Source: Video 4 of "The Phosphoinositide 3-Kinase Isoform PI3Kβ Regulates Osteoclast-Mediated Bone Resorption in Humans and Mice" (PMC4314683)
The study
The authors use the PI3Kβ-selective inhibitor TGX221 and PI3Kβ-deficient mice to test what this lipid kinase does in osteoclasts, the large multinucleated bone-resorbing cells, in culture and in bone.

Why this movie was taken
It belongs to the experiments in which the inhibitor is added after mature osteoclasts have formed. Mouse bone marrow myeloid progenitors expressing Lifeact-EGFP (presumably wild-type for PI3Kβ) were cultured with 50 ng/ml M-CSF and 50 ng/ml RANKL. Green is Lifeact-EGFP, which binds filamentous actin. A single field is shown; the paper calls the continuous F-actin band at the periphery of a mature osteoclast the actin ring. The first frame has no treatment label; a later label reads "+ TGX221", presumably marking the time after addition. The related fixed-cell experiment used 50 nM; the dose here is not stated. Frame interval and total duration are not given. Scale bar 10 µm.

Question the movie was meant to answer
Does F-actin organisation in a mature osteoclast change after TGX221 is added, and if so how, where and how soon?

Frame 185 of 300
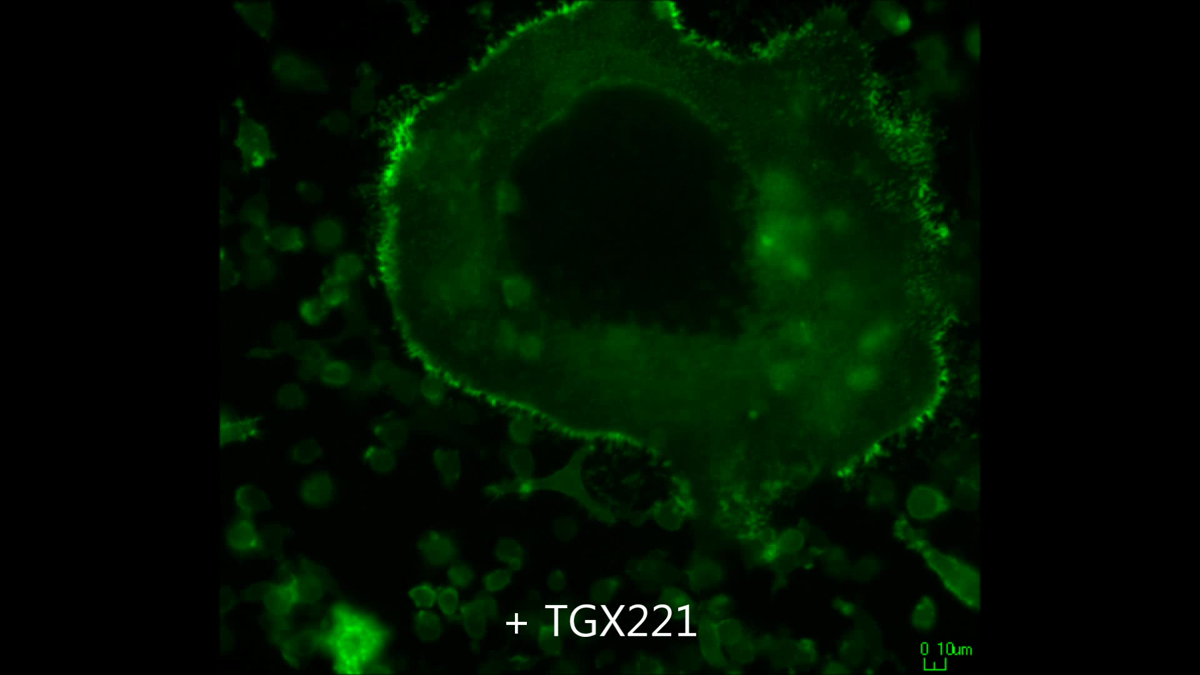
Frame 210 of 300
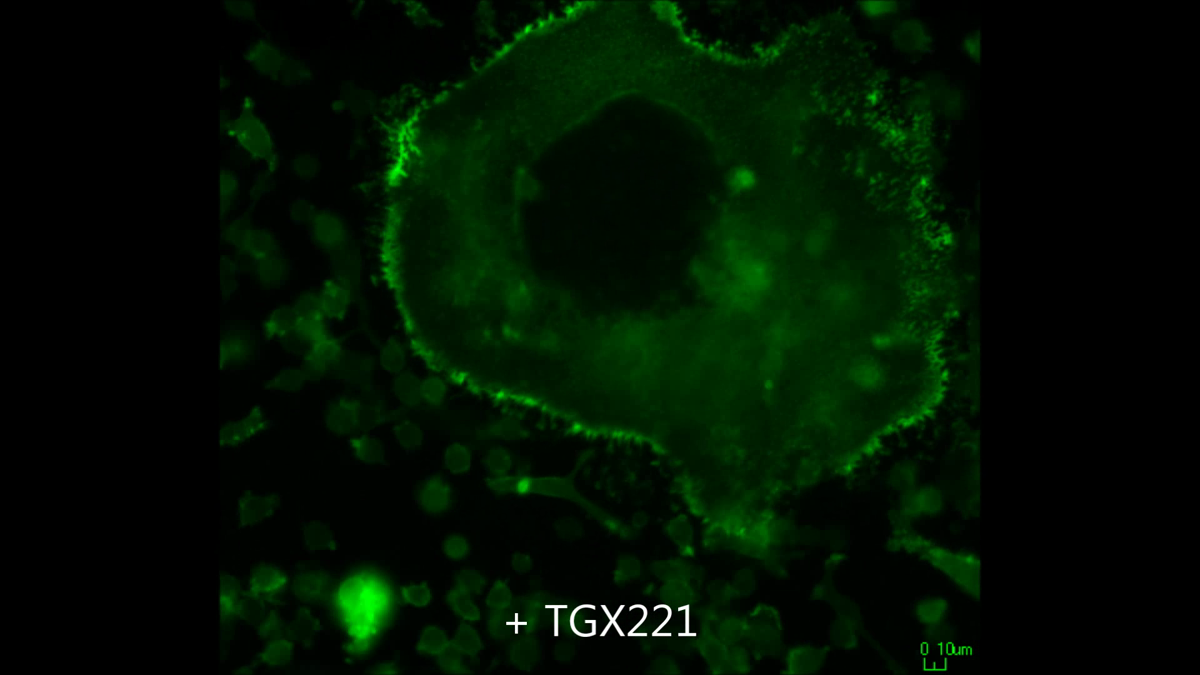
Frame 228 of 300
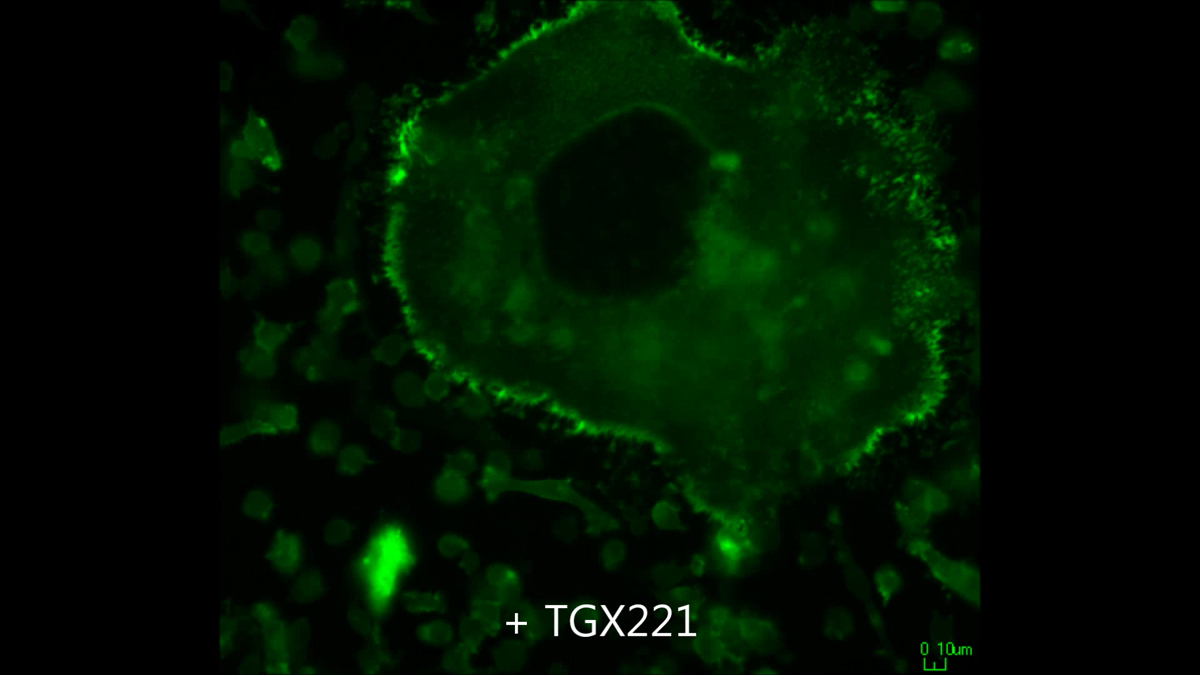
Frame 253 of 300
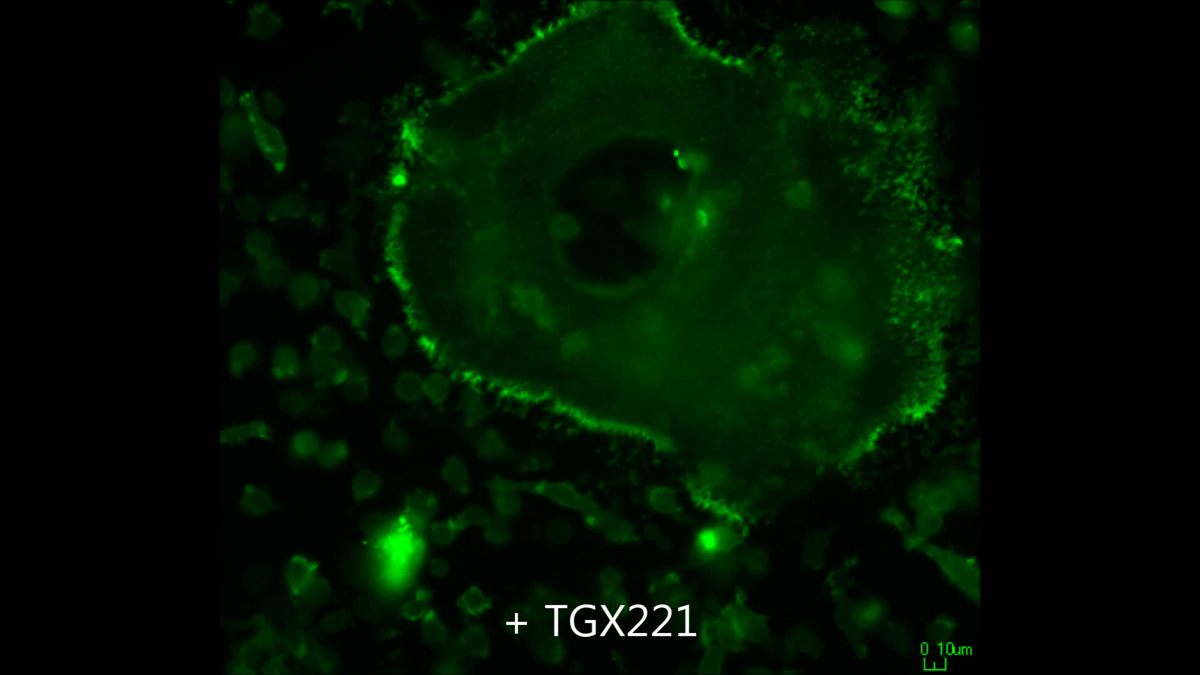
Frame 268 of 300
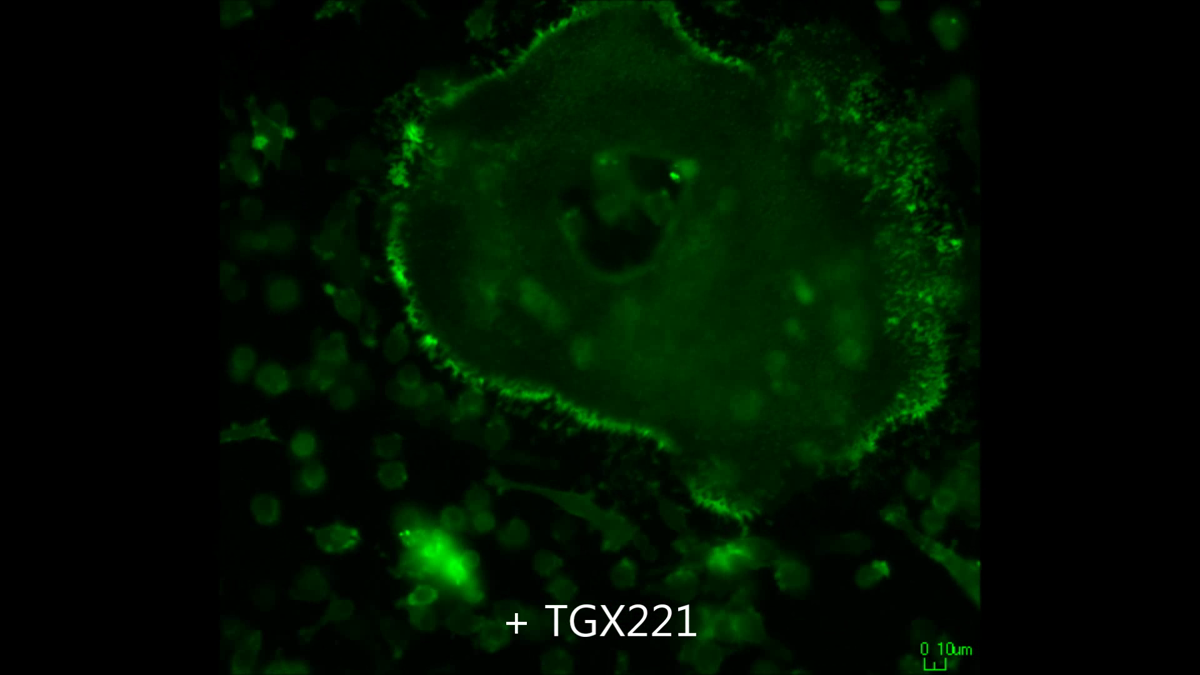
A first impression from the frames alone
A field of new actin puncta fills an adhesion gap and deepens along one side despite continued inhibitor. Frames: at about frames 117-154 the far margin has a gap in its edge row. Scattered dots appear behind the upper shoulder on that side by frames 180-188, and the field then extends along the margin and inward until frame 300. The side near the neighbour keeps a bristly edge instead. Inference: actin nucleation persists or recovers while belt alignment does not, perhaps a return to a cluster-like podosome state. The one-sidedness suggests incipient polarity of a previously symmetric cell.

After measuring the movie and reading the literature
Long-lived actin spots fill bare margin under TGX221
In the single giant bone-resorbing cell filmed after a PI3K-beta blocker broke up its actin ring, a broad band of new actin spots built inward along one side, and spots all round this cell's edge stayed in place unusually long; whether the drug caused this is untested.

What could not be tested comes first: there is one drug-treated large cell, no adhesion marker, no time base and no late check of drug activity. Everything below describes 1 of 1 treated cell, against 1 vehicle cell.

A mature osteoclast carries a peripheral belt of podosomes, actin columns that normally recycle within minutes. TGX221 breaks the belt, as the authors report. The question is what follows.

The late field is real. A stretch of right-hand margin that had lost its spots (4 per 10,000 px at frame 137) held over 60 by frame 245 and then levelled off. It was bare only transiently, since the smeared belt had earlier occupied it. Spots more than 20 px inside the edge rose from 4 to 54 on that side and from 19 to 57 at the upper right, while nine of twelve sectors ended at 18 or fewer. Constant sharpness in the adjacent row and absence of the final pattern earlier argue against refocusing, although other edges sharpened slowly. New spots were added at ever more inner positions and then stayed.

Lifetimes are unusual but not special to the field. With one tracker, 14-17% of tracks in the field last ten or more distinct images; so do 10-15% elsewhere around this cell's edge and 8% in its interior, against 0-1.6% in vehicle regions and none among moving background cells. Some faint vehicle dots are also stable by correlation. Persistence is thus a late property of this whole cell, and compression or general quieting may add to it.

Evidence against a drug-caused slowing of turnover: a small osteoclast in the same dish, under drug throughout tracking, had 0 of 600 long tracks, and cells in the movie inferred to be PI3K-beta-null showed no extra persistence in 3 of 3 cells, within the limits of low magnification.

The first reader's observation therefore stands. Persistent actin assembly without belt order is supported for this cell. A return to an ordinary podosome cluster does not fit the lifetimes; the often elongated spots suit short focal-adhesion-like streaks as well as stabilised podosomes. Polarity is untested: the small drifts seen could be cell movement or stage drift. Drug loss is not excluded, though no belt returned.

The paper covers fragmentation and patchiness, not this late phase. Belt defects with longer-lived podosomes are known from Tubb6 loss, and patches from Myo9b loss. What remains new is a one-sided, inward-growing field of spots after acute inhibition, in one cell, with its cause unknown.

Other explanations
1. Focal-adhesion-like streaks in a quiet or contracting cell. For: elongation, persistence round the whole edge, outer bristles. About 45% as the identity of the spots. Pure retraction remnants about 10%; against: spots arise in cytoplasm that had none.
2. Drug loss and partial recovery. For: late, growing. Against: no belt by f300. Untested without phospho-Akt; about 15%.
3. Focus change or cell flattening revealing spots. For: left and bottom edges sharpen slowly, the dark centre closes. Against: adjacent shoulder row constant, no early pattern. About 10%.
4. Illumination stress or ageing alone. For: only about 5 distinct pre-label images, one cell. Against: vehicle belt kept for the same number of images. About 10%.
5. Compression or general quieting inflating persistence. For: interior texture also static (lag 8 0.65; 8% long tracks). Against: background cells 0/361 in the same images. About 15% as main source of persistence.

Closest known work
Nearest: PMC8639228 (opened): Tubb6 knockout osteoclasts have abnormal belts, with isolated podosome lifespan 3.31 versus 2.5 min. Same pairing of belt defect and longer-lived actin spots; differs in cause, size of effect and absence of a one-sided accreting field in passages read. Left as new: the late, inward-accreting field after acute TGX221, in one cell.
PMC4314683 (opened): source; ring fragmentation and patches in null cells.
PMC5070766 (opened): podosome half-life 2-4 min, tracking PI(3,4,5)P3 synthesis and turnover; loss of the PSTPIP1 complex blocks sealing-zone disassembly.
PMC3900720 (opened): Myo9b knockdown, fewer belts, more internal rings and F-actin patches.
PMC1779809 (opened): cluster-to-belt maturation, structure.
PMC3332428 (opened, abstract): PI3K products at fusion sites; Tks5 and circumferential podosomes.
PMC8196221 (opened, only the abstract passage returned): Src loss disrupts the belt.

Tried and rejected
Rejected: focus step, drift, duplicated images, fixed pattern or random linking as the source of the field; spread by inward flow; seed of a new belt by f300. Rejected after recheck: that persistence is special to the new field, that it is shared by the small drug-exposed osteoclast, or that it repeats in null cells. My first draft called that small osteoclast 'untreated-looking'; it was tracked from f29, under the drug label throughout. A check failed for memory and was redone.

